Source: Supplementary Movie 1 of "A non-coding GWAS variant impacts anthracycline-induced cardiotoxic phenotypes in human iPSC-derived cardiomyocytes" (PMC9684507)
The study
The authors use cardiomyocytes made from human induced pluripotent stem cells to test whether a single-nucleotide variant, rs28714259 (G or A), affects how the cells respond to the anticancer drug doxorubicin, with or without dexamethasone (a glucocorticoid) given first. They measure viability, contraction and gene expression.

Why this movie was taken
It is the control condition for the G/G genotype, in a set of six movies (G/G and A/A; control, doxorubicin, dexamethasone then doxorubicin). Control cells received only vehicles: 0.1% ethanol for 24 h, then 0.1% DMSO for 24 h. Single panel, 10x phase contrast, no fluorescent marker; live cells at 37 °C and 5% CO2, plated as a layer in a 96-well plate. Methods state acquisition at 5 ms intervals for 15 s per field, converted to 12 frames-per-second movies; how the frames of this file map to real time is unsure. No clock, label or scale bar is seen in the first and last frames.

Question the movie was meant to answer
What contractile movement, if any, do these cells show without doxorubicin: how strong, how often, and where in the field?

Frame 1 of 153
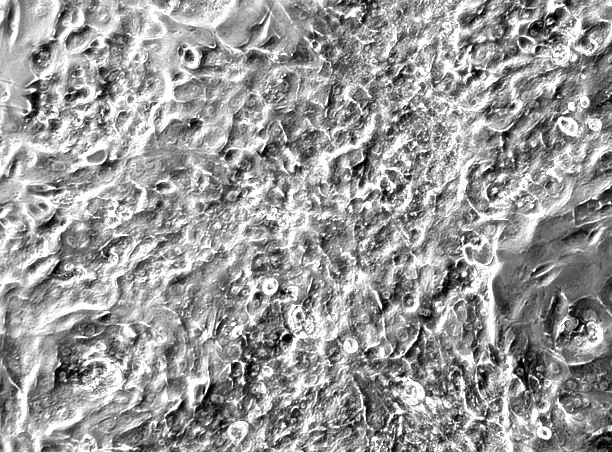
These human iPSC-derived cardiomyocytes have joined into a nearly continuous sheet that can act as a small piece of heart muscle. In such cultures generally, cells fire spontaneously, calcium enters through L-type channels and triggers further release from the sarcoplasmic reticulum, and myosin then shortens the sarcomeres until calcium is pumped away. Gap junctions pass the action potential between neighbours, so a well-coupled sheet tends to twitch as one. Doxorubicin can damage this machinery through DNA breaks, mitochondrial injury and disturbed calcium handling; these G/G cells received only vehicle, so they set the baseline of beat strength, rate and extent against which the drug is judged.

The sheet looks largely intact: tightly packed, granular cells, some with visible nuclei, fill the centre, and bright ridges probably mark thick borders or folds where cells pile up or pull on each other. Smooth, thin areas at the upper left and right edge hold flat, spread cells or bare substrate, and probably contain little contractile muscle. The few rounded, refractile bodies are probably dead or loosely attached cells, common even without drug. A single frame cannot tell contraction from rest; rhythmic displacement of these ridges and granules, absent or weaker in the thin areas, would reveal beating.

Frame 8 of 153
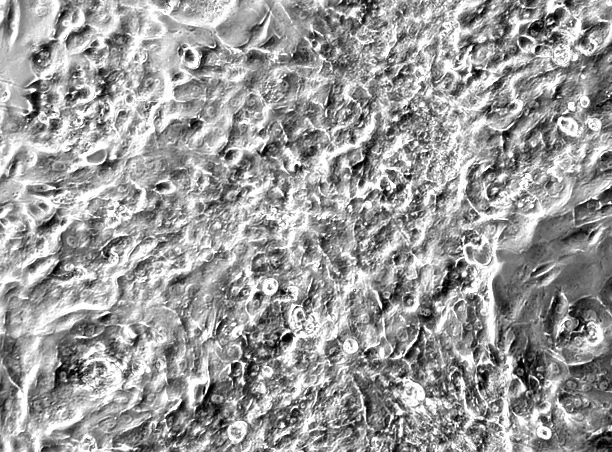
The muscle sheet fires its first contraction. Cells keep their rest positions through frame 6, then ridges, borders and granules jump within one frame at frame 7 and move farther at frame 8. Patches that lie far apart start together: the dense cells around the central ridge, those below the thin upper-left area and those along the lower edge. Stage drift would carry everything one way, but here the patches move in different directions while the flat cells in the thin areas barely shift. Sarcomere shortening therefore fits best.

Such a near-simultaneous start suggests that an action potential crosses the coupled sheet in less than a frame or two and releases calcium almost everywhere, though neither is imaged. In other iPSC-cardiomyocyte sheets, contraction likewise begins at several sites after one travelling excitation (PMC7511828).

The displacement is a small fraction of a cell's width, as expected for muscle glued to stiff plastic, but already far above resting jitter. The cells beside the ridge are near their greatest shift by frame 8, while the sheet as a whole is still shortening.

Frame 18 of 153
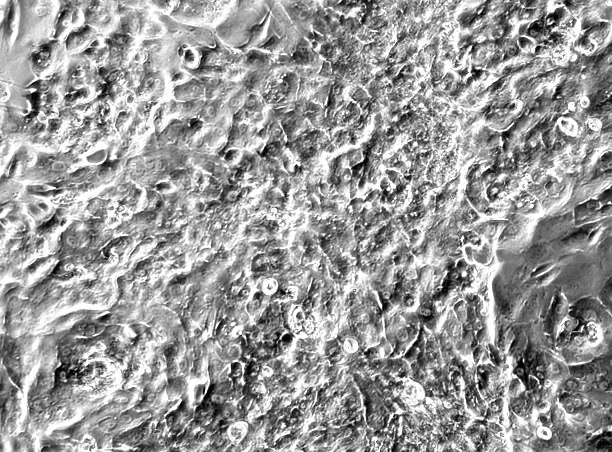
The muscle sheet completes its first beat. Shortening across the sheet is greatest at about frames 10 to 11, declines slowly to frame 15, and then collapses over frames 16 to 18, when cells return close to their rest positions. The twitch thus lasts about 11 frames from its start near frame 7, roughly 0.9 s if playback is real time, which is unsure.

Cells do not all share this time course. Those beside the central ridge begin to slide back soon after frame 9 and have lost about half their shift by frame 12, while many cells farther out are still holding. The neighbours probably reach full tension later and pull the ridge cells back before calcium has fallen.

A slow sag followed by a fast release resembles the phases of relaxation seen in other iPSC-cardiomyocyte sheets, where calcium uptake by SERCA and export by the sodium-calcium exchanger are thought to contribute (PMC7511828). Calcium is not imaged here. The rounded bodies are nudged slightly, probably carried by the cells beneath them.

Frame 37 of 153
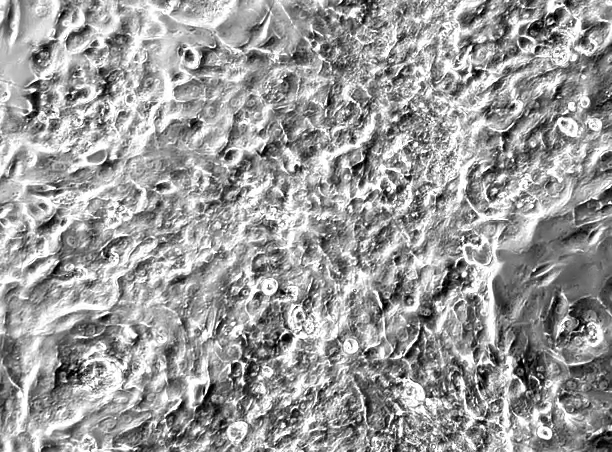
The muscle sheet rests, then contracts a second time. From frame 19 to 29 cells hold their rest positions. At frame 30 the same patches as before, around the central ridge, at the upper left and along the lower edge, start to move together, and shortening is greatest at about frames 33 to 35. By frame 37 most of the sheet still holds more than four fifths of its shift, although the cells beside the ridge have already slid more than halfway back.

Repeating the same displacement pattern in the same places makes a true beat far more likely than crawling or drift. It also implies that the contractile cells, their attachments and their coupling fix which way each region moves.

The slits in the thin right-hand region keep their shape during the contraction, so the pull reaching those flat cells is too small to see, or is resisted by their own adhesion.

The onset comes about 23 frames after the first near frame 7, roughly 1.9 s if playback is real time. Membrane depolarisation between beats probably sets this pause, though voltage is not imaged.

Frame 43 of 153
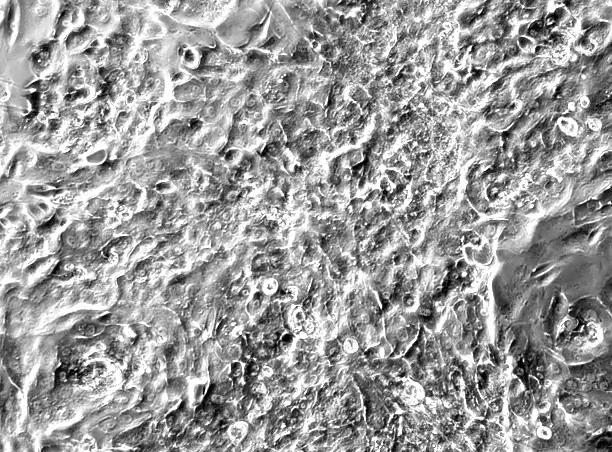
The muscle sheet relaxes from its second contraction. Shortening is still about four fifths complete at frame 38. It then falls quickly, to about half at frame 40 and less than a fifth at frame 41, and the cells are back at rest by about frame 43. The cells beside the central ridge, which began sliding back earlier, finish with the rest of the sheet.

The whole twitch lasts about 12 frames, roughly 1 s if playback is real time, and most of the recoil takes only three. That timing suits muscle held short while calcium stays raised, followed by rapid detachment of myosin as calcium is cleared. Stretched cytoskeleton, junctions and adhesions probably then spring the cells back, though none of this is imaged.

The recovery is complete, so attachment to the plastic survives the pull and shortening is reversible. The flat cells of the thin right-hand region keep their slits unchanged, which means the recoil is a property of the muscle and not a focus change across the field.

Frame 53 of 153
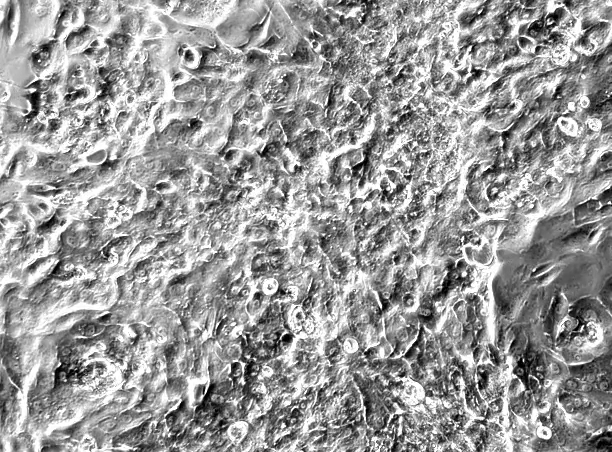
The muscle sheet is at rest between beats. From frame 43 to 53, cells beside the central ridge and in the other moving patches keep their positions, and the slits in the thin area by the right edge and the sheet's free edge also hold still. Small changes in grain are no larger than resting jitter.

During such a pause, cytosolic calcium is generally low and myosin largely detached from actin. Meanwhile the membrane drifts towards threshold. In iPSC-derived cardiomyocytes this spontaneous drift is largely put down to scarce inward-rectifier potassium current, which leaves the resting membrane depolarised (PMC10751953). That is probably happening here, but it leaves no trace in phase contrast.

The first two onsets, near frames 7 and 30, were 23 frames apart, and frame 53 is again 23 frames after the last. A perfectly regular sheet would fire about now, so a longer wait would show that its pacing varies.

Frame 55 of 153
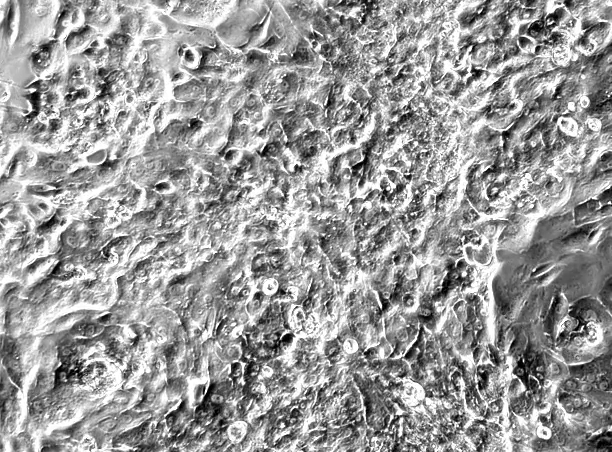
The muscle sheet begins its third contraction. Cells hold their rest positions at frame 54. At frame 55 they have already reached about half of the displacement typical of these beats, in the cells around the central ridge, in the dense patch at the upper left and along the lower edge. The tissue between these patches moves less, and the rounded bodies and the slits in the thin right-hand region show no clear shift yet.

Such separated patches starting in one frame suit an action potential that spreads quickly through gap junctions, with calcium release in each region soon after. Neither is imaged. The slower tissue between them may be muscle that shortens later, or cells pulled along by their neighbours.

This onset comes about 25 frames after the one near frame 30, against 23 frames before it. Firing is therefore close to regular so far, at roughly 2 s per beat if playback is real time.

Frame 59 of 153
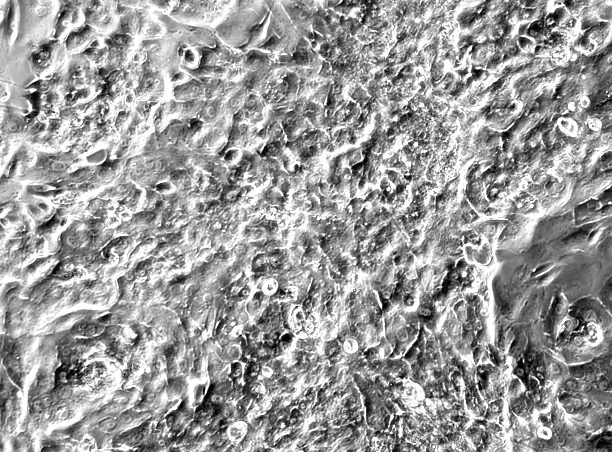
The muscle sheet reaches the height of its third contraction and holds it. Displacement across the sheet grows through frames 56 and 57, is greatest at about frames 58 to 59 and has not yet begun to release. The strongest movement again lies along the lower edge, around the central ridge and in the upper-left patch, in the same directions as before.

Within this hold, regions trade pull. The cells beside the central ridge reach their greatest shift at about frames 56 to 57 and by frame 59 have slid back about a third of the way, while tissue between the patches is still gaining. Since the sheet as a whole remains shortened, this local return is probably not relaxation. More likely, slower neighbours develop tension and draw the ridge cells back, like a tug-of-war between connected muscle regions.

The rounded bodies are nudged late and slightly, as passive cargo would be. Calcium is presumably still raised and myosin cycling, though neither is imaged.

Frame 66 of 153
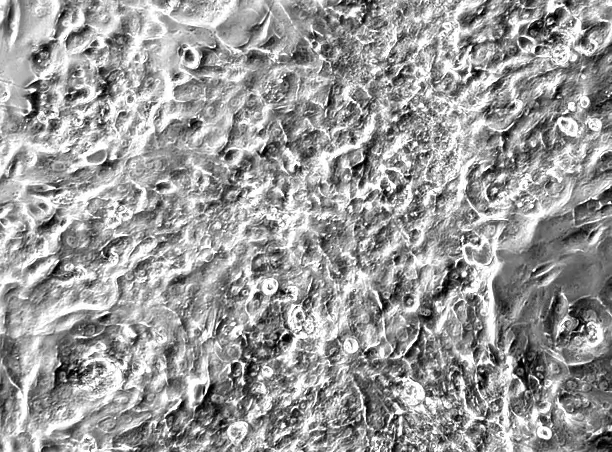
The muscle sheet relaxes from its third contraction. Shortening ebbs slowly from frame 60 to 62 and faster by frames 63 to 64. It drops steeply at frame 65, and by frame 66 only a small part of the displacement is left. The cells around the central ridge are already back at rest, ahead of the slower tissue between the moving patches.

The twitch has lasted about 11 frames from its onset near frame 55, much like the two before it, so calcium removal and myosin release probably take a similar time at each beat. A slow ebb ending in a quick fall also repeats. Calcium clearance from most cells at nearly the same moment could produce the fast fall, with elastic recoil of the cytoskeleton and junctions restoring shape, but this is inferred from movement alone.

The slits in the thin right-hand region stay unchanged throughout, so the flat cells there do not visibly share the recoil.

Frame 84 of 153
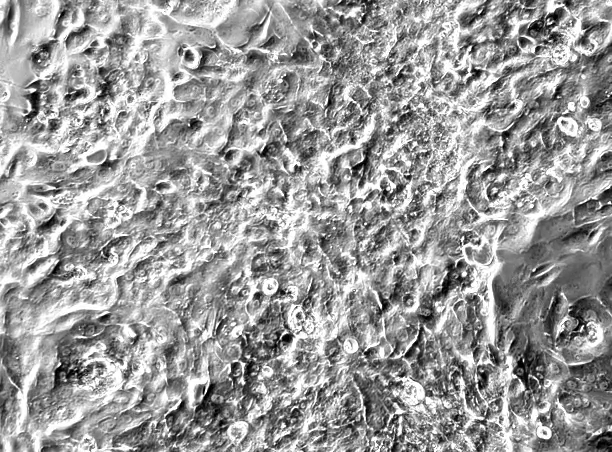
The muscle sheet rests through this whole interval. After a last trace of relaxation at about frames 67 to 70, the cells beside the central ridge, the upper-left patch and the lower edge all keep their positions to frame 84. No twitch appears in any frame, even though a contraction as small as the earlier ones would displace these cells far beyond resting jitter.

Frame 84 is 29 frames after the onset near frame 55, so this pause already exceeds the earlier gaps of 23 and 25 frames. The stillness of every patch at once suggests that no impulse was started, since conduction block in one region should leave others beating. Slower pacemaker depolarisation in whichever cells lead the rhythm is therefore likelier than failed spread, though voltage is not imaged. Spontaneous beat-to-beat variation is common in iPSC-derived cardiomyocytes.

The sheet shows no sustained shortening or detachment, so this is an ordinary long diastole, with no sign of contracture or injury.

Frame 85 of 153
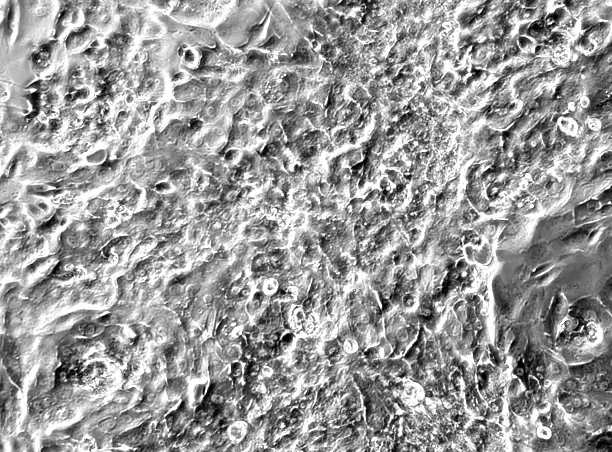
The muscle sheet begins its fourth contraction, ending the long pause. Within one frame the cells around the central ridge, the ridge itself, the upper-left patch and the lower edge all shift, by roughly two fifths of the displacement reached in earlier beats. They move in the same directions as before. The slits in the thin right-hand region and most rounded bodies hold still, so stage drift is not the cause.

The onset comes 30 frames after the one near frame 55 (2.5 s if playback is real time), longer than the gaps of 23 and 25 frames before it. That all patches return together after the pause supports one shared trigger, probably a single pacemaking site or coupled group that fired late, with an action potential and calcium release then spreading through the sheet. Voltage and calcium are not imaged.

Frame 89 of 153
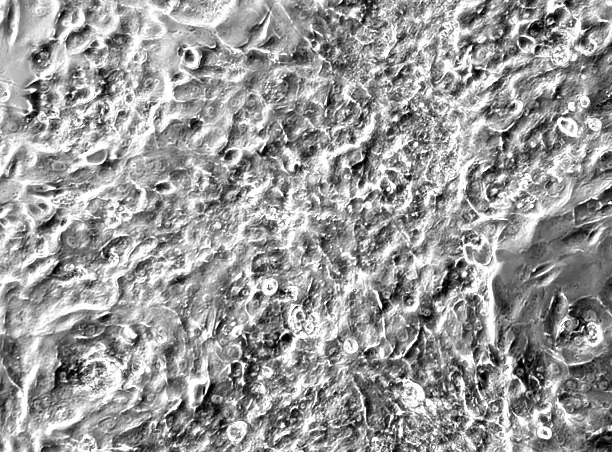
The muscle sheet shortens to the peak of its fourth contraction. Displacement keeps growing from frame 86 and is greatest at about frames 88 to 89, with the lower edge, the cells around the central ridge and the upper-left patch moving most. Relaxation has not begun across the sheet. Only the cells beside the ridge have started to slide back, again probably because later neighbours pull against them.

This contraction is slightly larger, by about a tenth, than the two that followed shorter pauses. In heart muscle generally, a longer rest gives the sarcoplasmic reticulum time to refill and its release channels time to recover, so the next release can be bigger. That is a plausible but unproven reading of so small a difference.

The rise takes about four frames, roughly 0.3 s if playback is real time. It is too coarsely sampled to give a true contraction speed.

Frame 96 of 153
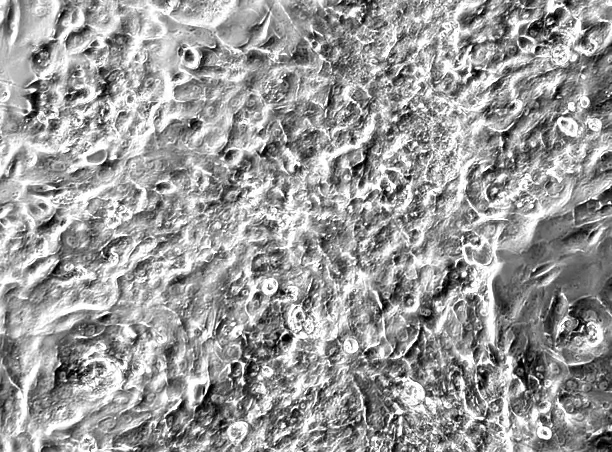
The muscle sheet relaxes from its fourth contraction. Shortening sags slowly from frame 90 to 94, falls by more than half at frame 95, and is almost gone by frame 96. The cells around the central ridge return early and those between the moving patches last, the same order as in earlier beats. The slits in the thin right-hand region stay as they were.

The twitch has taken about 11 to 12 frames, close to 1 s if playback is real time, even though the preceding pause was the longest so far. Beat length therefore stays nearly fixed while the pause varies. That suggests that impulse initiation sets the timing of beats, while calcium removal and myosin release follow a steady course within each one. None of these is imaged.

Gaps between onsets now stand at about 23, 25 and 30 frames. Whether the sheet is slowing or merely variable needs further beats.

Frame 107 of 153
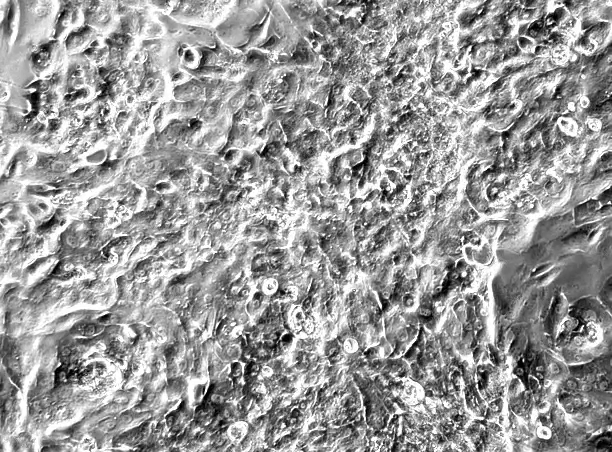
The muscle sheet rests after its fourth beat. The last of the recoil fades by about frame 98, and from then to frame 107 the cells beside the central ridge, the mounded cells at the lower left and the lower edge keep their positions. The slits in the thin right-hand region also stay open.

The cells return to the shape they held before the contraction, with no residual shortening, so calcium has probably fallen far enough for most myosin to release actin. The membrane is presumably drifting back towards threshold, but neither voltage nor calcium is imaged.

About 22 frames have passed since the onset near frame 85, against earlier gaps of 23, 25 and 30. A contraction in the next frame or two would mean that the long pause was an exception; continued rest would point to slowing.

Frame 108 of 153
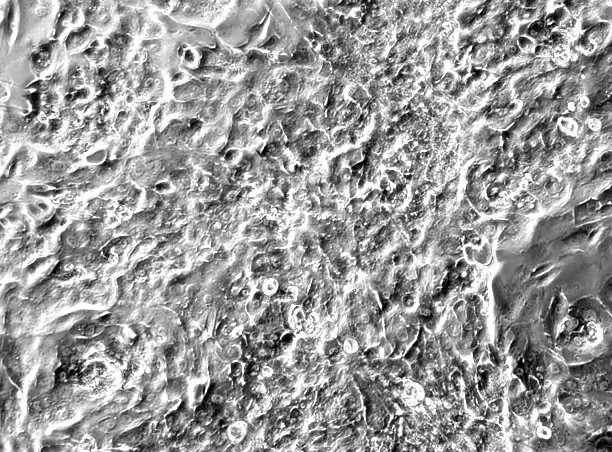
The muscle sheet begins its fifth contraction. Within one frame the cells around the central ridge, the ridge itself, the upper-left patch and the lower edge jump to about half of their usual displacement, while the tissue between these patches moves less. The slits within the thin right-hand region and most rounded bodies stay in place, which argues against stage drift.

The same patches lead as in earlier beats, so the order is a stable feature of the sheet. Well-developed myofibrils or weaker attachment in these regions could let them shorten first, while the tissue between is stiffer, slower or only pulled along. Those are guesses, since neither sarcomeres nor adhesion is imaged.

This onset comes about 23 frames after the one near frame 85. With gaps of 23, 25, 30 and 23 frames, the sheet is not steadily slowing; it keeps a fairly regular rhythm with one long pause, as might follow from a pacemaking group that varies in its rate of depolarisation.

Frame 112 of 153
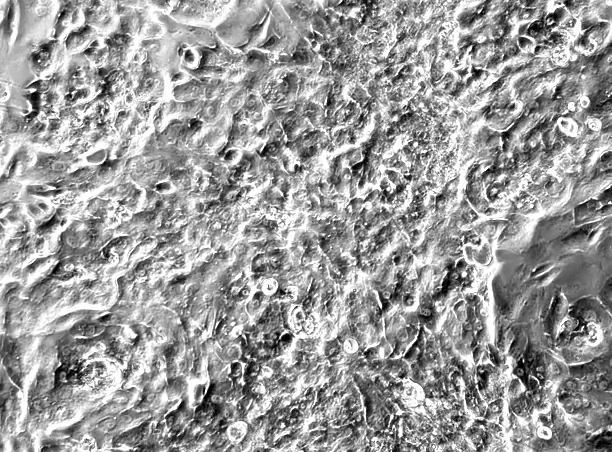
The muscle sheet develops and holds its fifth contraction. Displacement grows through frames 109 and 110 and levels off at about frames 111 to 112, with no release yet across the sheet. The lower edge, the upper-left patch and the cells near the central ridge again move most.

The cells beside the ridge are the exception: they reach their greatest shift by frames 109 to 110 and have slid back about a quarter of the way by frame 112, while tissue between the moving patches is still gaining. As before, this probably reflects later-shortening neighbours drawing the ridge cells back, because calcium removal should not end the contraction here so much earlier than next door. Early relaxation of these particular cells cannot be excluded without calcium imaging.

The rounded bodies shift slightly and late with the cells beneath them, and the flat cells in the thin right-hand region keep their slits unchanged.

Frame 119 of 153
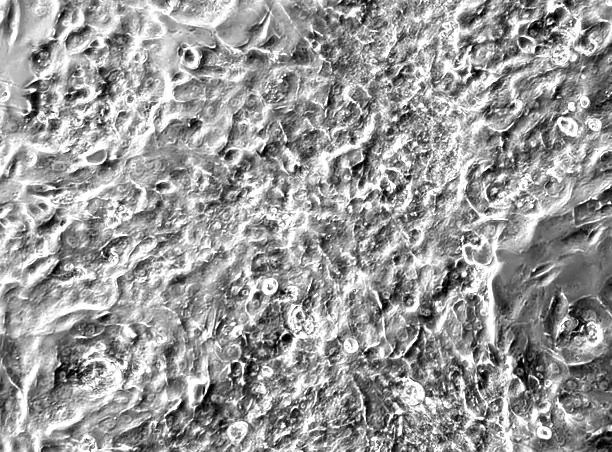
The muscle sheet relaxes from its fifth contraction. Shortening declines slowly from frame 113 to 117, then falls steeply, to less than half at frame 118 and about a seventh at frame 119. The cells around the central ridge are nearly back at rest, and the slits in the thin right-hand region stay open and unchanged.

The twitch has again lasted about 11 to 12 frames, with a slow sag and a fast final release. Repeating this shape beat after beat suggests that calcium is cleared on the same schedule each time, so that myosin lets go of actin across the sheet almost together and elastic recoil restores cell shape. Neither calcium nor force is imaged.

The cells settle towards the positions they held before the beat, without creep or detachment, so the contraction is reversible. No early extra twitch interrupts the recoil, as might happen if calcium leaked from overloaded stores.

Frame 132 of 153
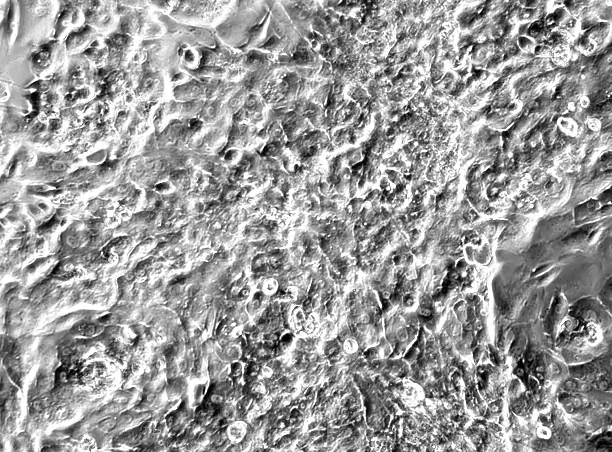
The muscle sheet rests and then begins its sixth contraction. From frame 120 to 130 cells keep their rest positions. At frame 131 they start to move in the cells around the central ridge, the upper-left patch and the lower edge, and by frame 132 they have reached more than four fifths of their usual displacement. The slits in the thin right-hand region hold still, so shortening of the muscle again fits better than stage drift.

The onset comes 23 frames after the one near frame 108, matching the gap before it and the first gap of the movie. That is roughly 1.9 s, or about 31 beats per minute, if playback is real time. The sheet thus appears to have a preferred interval, with the 30-frame pause as an outlier. A single dominant pacemaking group would explain both the repeating interval and the near-simultaneous start in distant patches, though the impulse itself is not imaged.

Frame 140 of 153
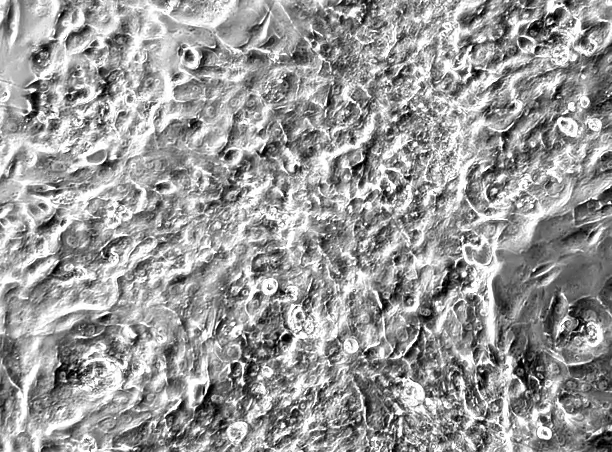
The muscle sheet passes through the peak of its sixth contraction and begins to relax. Displacement is greatest at about frames 134 to 135, sags slowly to about three quarters at frame 139, and is down to about half at frame 140, where the fast part of the recoil is under way. The cells beside the central ridge peaked earlier, at about frames 132 to 133, and have slid most of the way back.

The order repeats once more: ridge cells first, the tissue between the moving patches last, and a long hold before release. In working muscle generally, shortening lasts while calcium keeps the thin filaments switched on, then ends as SERCA and the sodium-calcium exchanger clear it. This hold of several frames probably reflects that, though calcium is not imaged.

The slits in the thin right-hand region keep their places. The sheet is still partly shortened at the end of this interval, so this beat's recovery is not yet complete.

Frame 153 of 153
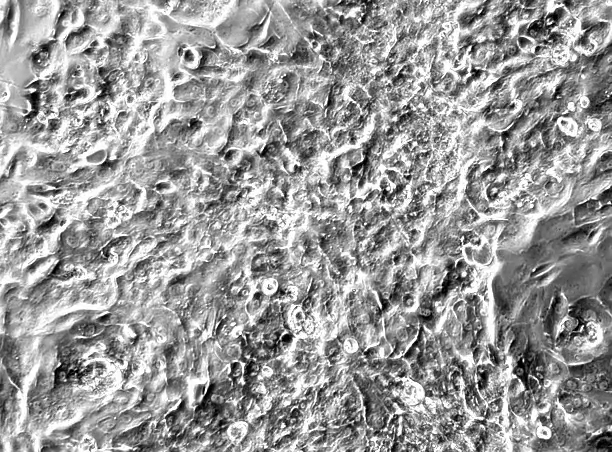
The muscle sheet finishes relaxing from its sixth contraction and then rests. Recoil continues through frames 141 and 142, the cells are back at rest by about frame 143, and they keep their places to frame 153. The pause is 22 frames from the last onset, just short of the usual 23, so the lack of a seventh contraction does not show that firing has stopped.

Overall, vehicle-treated G/G cells contract six times, with onsets near frames 7, 30, 55, 85, 108 and 131. The gaps are 23, 25, 30, 23 and 23 frames, about 29 beats per minute at real-time playback, or about 25 if the file spans the full 15 s. Each twitch lasts about 11 to 12 frames, nearly half of the cycle.

Movement involves much of the sheet and is strongest along the lower edge, around the central ridge and at the upper left; the thin areas hardly move. Displacement is small but nearly the same at every beat, and the sheet stays attached. The drug-free cells thus give a coordinated, fully reversible baseline.

